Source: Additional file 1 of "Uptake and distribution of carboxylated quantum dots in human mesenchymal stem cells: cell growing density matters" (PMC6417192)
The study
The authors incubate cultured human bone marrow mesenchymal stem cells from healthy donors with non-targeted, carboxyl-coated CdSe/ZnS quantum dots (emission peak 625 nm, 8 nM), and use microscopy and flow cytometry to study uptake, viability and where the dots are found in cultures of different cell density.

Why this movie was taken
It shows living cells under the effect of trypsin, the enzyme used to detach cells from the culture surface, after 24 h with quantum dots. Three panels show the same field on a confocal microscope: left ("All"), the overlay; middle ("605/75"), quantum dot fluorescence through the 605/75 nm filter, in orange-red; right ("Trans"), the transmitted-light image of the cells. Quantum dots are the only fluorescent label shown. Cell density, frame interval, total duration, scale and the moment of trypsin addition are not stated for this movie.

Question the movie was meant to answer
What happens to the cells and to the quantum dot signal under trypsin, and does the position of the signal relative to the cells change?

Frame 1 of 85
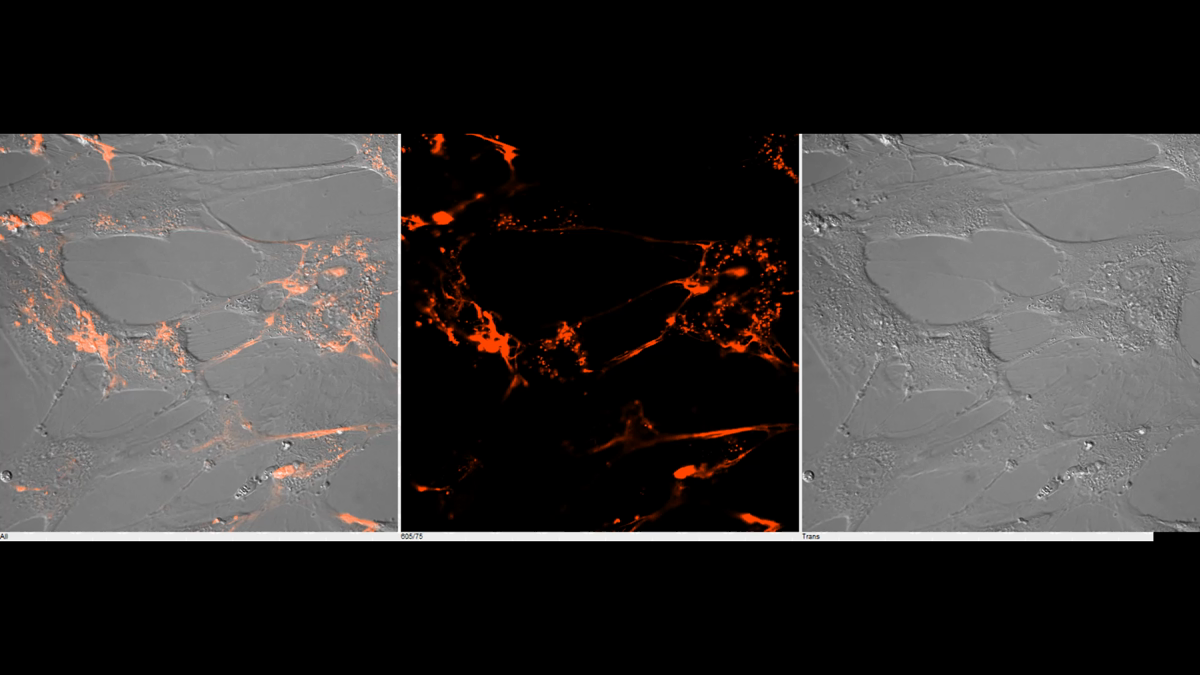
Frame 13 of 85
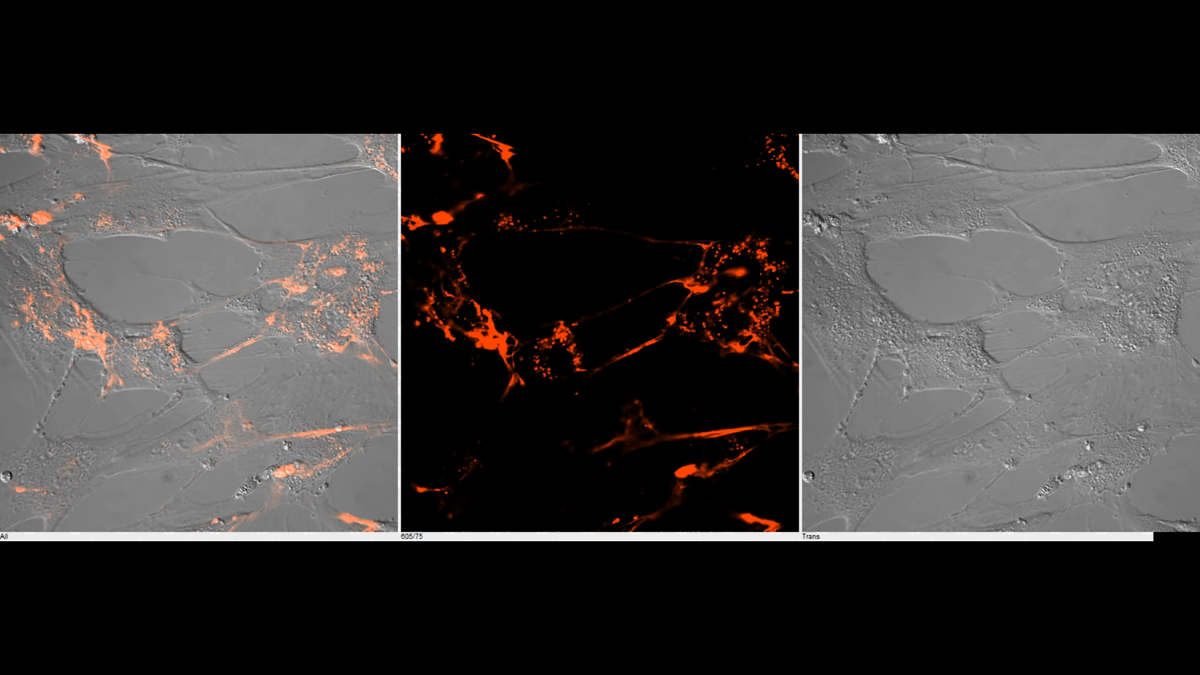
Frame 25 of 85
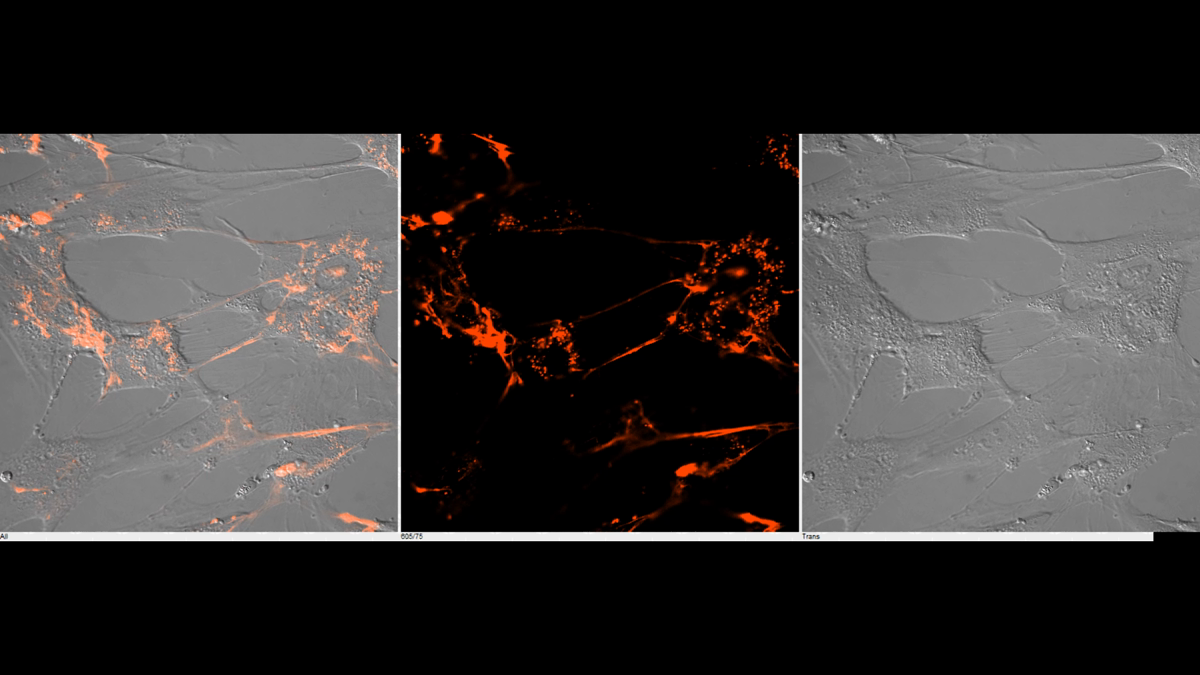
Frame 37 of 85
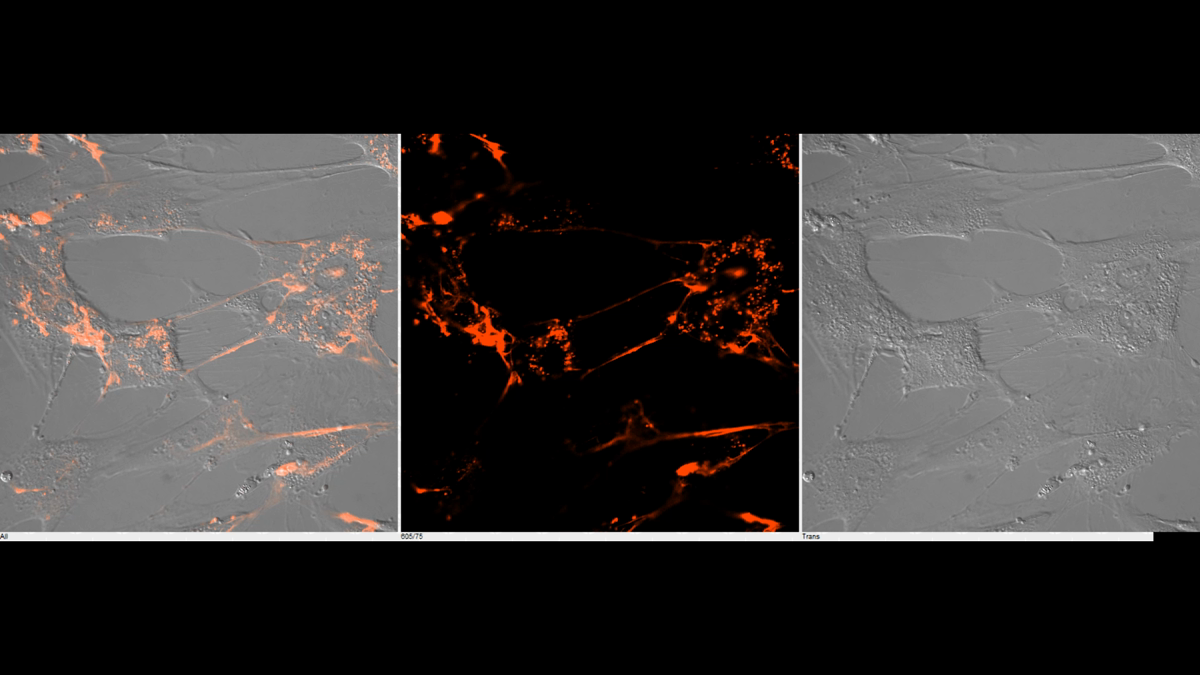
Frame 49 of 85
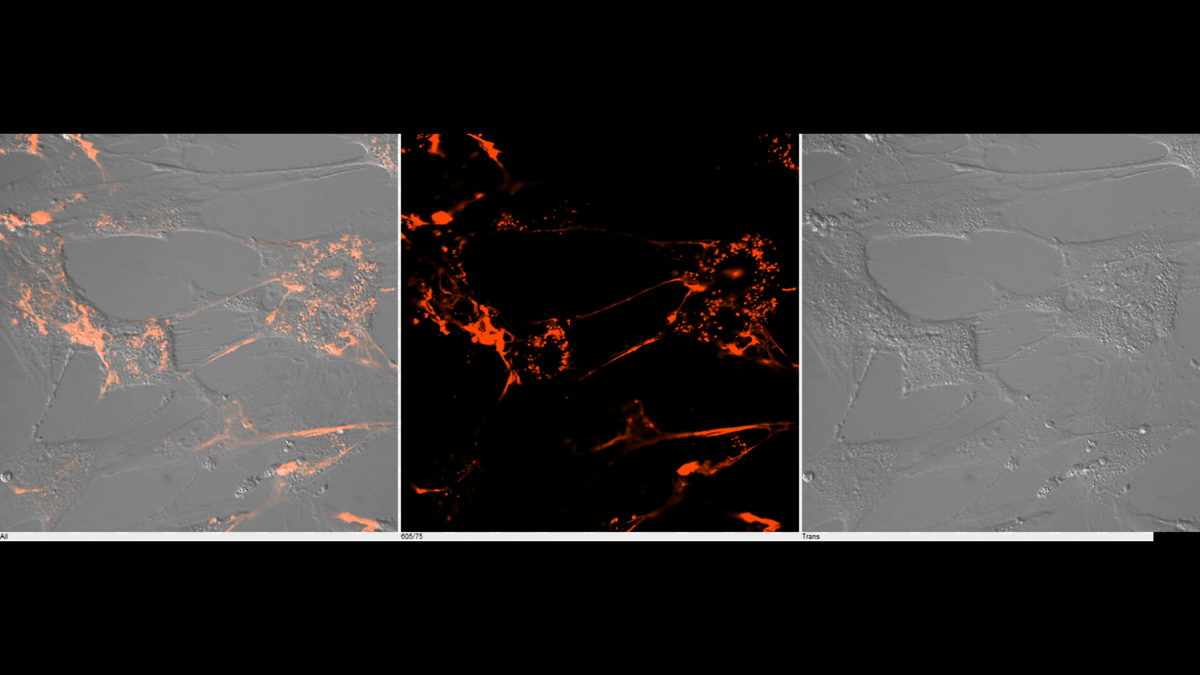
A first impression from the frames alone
A dot-coated bar stays in place while the second cell's margin withdraws past it, next to dot-free retraction fibres. Seen: a short, roughly horizontal dot-positive streak lies at the outer margin from the first frame. As the margin and its puncta move inward (mostly after frame 37), the streak shifts little and ends more isolated in the vacated strip. Fine fibres fanning from the same margin late in the movie carry little or no dot signal. The notes reported a dark vacated strip for the first cell only and did not describe this bar. Inference: this may be the movie's most direct test, with dots left outside a withdrawing cell. The contrast with dot-free fibres suggests that membrane of retraction fibres is not enough to bind dots, so the bar is more likely a matrix fibril. A neighbour's process at the field edge is an alternative, because the bar runs to the edge of the view.

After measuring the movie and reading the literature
Dot-coated strand lags behind a shrinking cell's edge
At the edge of one shrinking stem cell in a trypsin movie, one short quantum-dot-coated strand does not follow the edge inward, but it is not fixed either: it swings sideways and outward along a thin visible line, so the movie cannot say whether it is matrix or a cell process.

No test in this material can tell a matrix fibril from a cell process at this spot. There is no membrane or fibronectin label, the far end is out of view, and no untreated movie shows the same event. What follows rests on one bar at one cell margin in one movie.

A short dot-positive bar sits at the outer margin of the right-hand granular cell from frame 1. The margin withdraws about 10 pixels and its puncta go with it. The bar does not follow, and ends about 14 pixels from the margin, which was measured in the rows just below it. It is therefore unlikely to be a row of vesicles inside the shrinking cell body.

"Stays in place" is wrong. The bar moves up about 7 pixels, and its signal extends to the edge of the view while its left end later moves or fades outward. Part of the extension may be merging with a second signal at the edge. References across the field move by different amounts and in different directions, so this is not rigid drift.

A thin transmitted-light line lies along the bar and keeps a nearly constant offset from it in 28 of 28 images measured. It meets the cell margin in frame 2, and a dark trough still crosses the gap around frames 71-74 before weakening. That speaks against a strand wholly separate from the cell, and keeps an older process of the same cell possible.

The fine fibres around it show no dots above the display threshold. This does not show that membrane cannot bind dots: these fibres may have been drawn out after exposure, and the background is clipped. Lower on the same margin other strands do carry dots.

I favour a dot-coated strand outside or on the surface of the cell: matrix about 0.45, a neighbour's process 0.3, the same cell's older process 0.2. The force on it and the role of trypsin are untested.

The source paper already reports dots on extracellular and filopodia-like structures, and says without showing data that they remain on extracellular structures after trypsin. Its Fig 2d,e show similar bars beyond or at cell edges. Fig 1 was not viewed. Fibrils moved by cells and retraction fibres after enzyme detachment are known. What remains is one time course of one strand, a small illustration of the paper's own claim.

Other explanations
1. Process of a neighbouring cell beyond the edge, about 0.3. FOR: the strand runs out of view, the signal shifts to the right, the paper reports dots on processes joining cells (Fig 3). AGAINST: nothing decisive.
2. Older process or retraction fibre of the same cell, coated before trypsin, about 0.2. FOR: the line meets the margin in frame 2, a trough spans the gap until about frame 74, and it lies among the later fan. A fibre anchored at its tip would also stay behind. AGAINST: neighbouring fibres in that strip show no dots, but see rival 4.
3. Drift, focus or display artefact, about 0.05. Local shifts differ in sign and size. Against my dismissal: bar signal is not constant (6417 to 8106), its template score falls to 0.61 by frame 85, and late loss of the left end may be focus.
4. On the contrast: fibres drawn out during the movie may come from the cell's underside or from membrane not exposed to dots, or be below the clipped threshold. Their darkness does not then show that membrane cannot bind dots. Untested, but enough to remove the contrast as evidence for matrix.

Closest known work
Nearest: PMC6417192 (source, opened). Same: dots on extracellular structures, said to stay after trypsin. Different: no strand followed in time. What is left as new: one example that such a strand moves while the margin withdraws.
PMC10165398 (opened): HeLa cells detached with Accutase leave retraction fibres and their adhesions slip. Same kind of fibre fan; no nanoparticles, not trypsin.
PMC6759523 (opened): matrix fibrils stretched and distorted by cells; cites snapping and recoil of fibronectin fibrils. Same kind of movement; bone cells, GFP-collagen, no trypsin.
PMC5480321 (matching passages opened): carboxyl dots in skin stem cells; those passages concern endocytosis, with no extracellular strands.
PMC4199777 (search abstract only, not opened): trypsin raises later nanoparticle uptake.
Searches found no paper testing dots on retraction fibres; the search covers titles and abstracts only.

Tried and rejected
Whole-field drift: rejected, local shifts differ in sign and size. Whole-pixel sequential tracking: discarded, it misses slow drift and returned 0 for features that sub-pixel matching shows moving. Matching the transmitted-light line along its own length: unreliable, scores 0.43-0.70. Sub-pixel matching of the bar gives no sideways value (0 throughout) because the search window ends at the panel edge, so only its vertical shift is used. Saturation: no bar pixel reached 250 in sampled frames, though single frames peak at 255. Text of Additional file 5 was not extractable; its page was viewed instead.

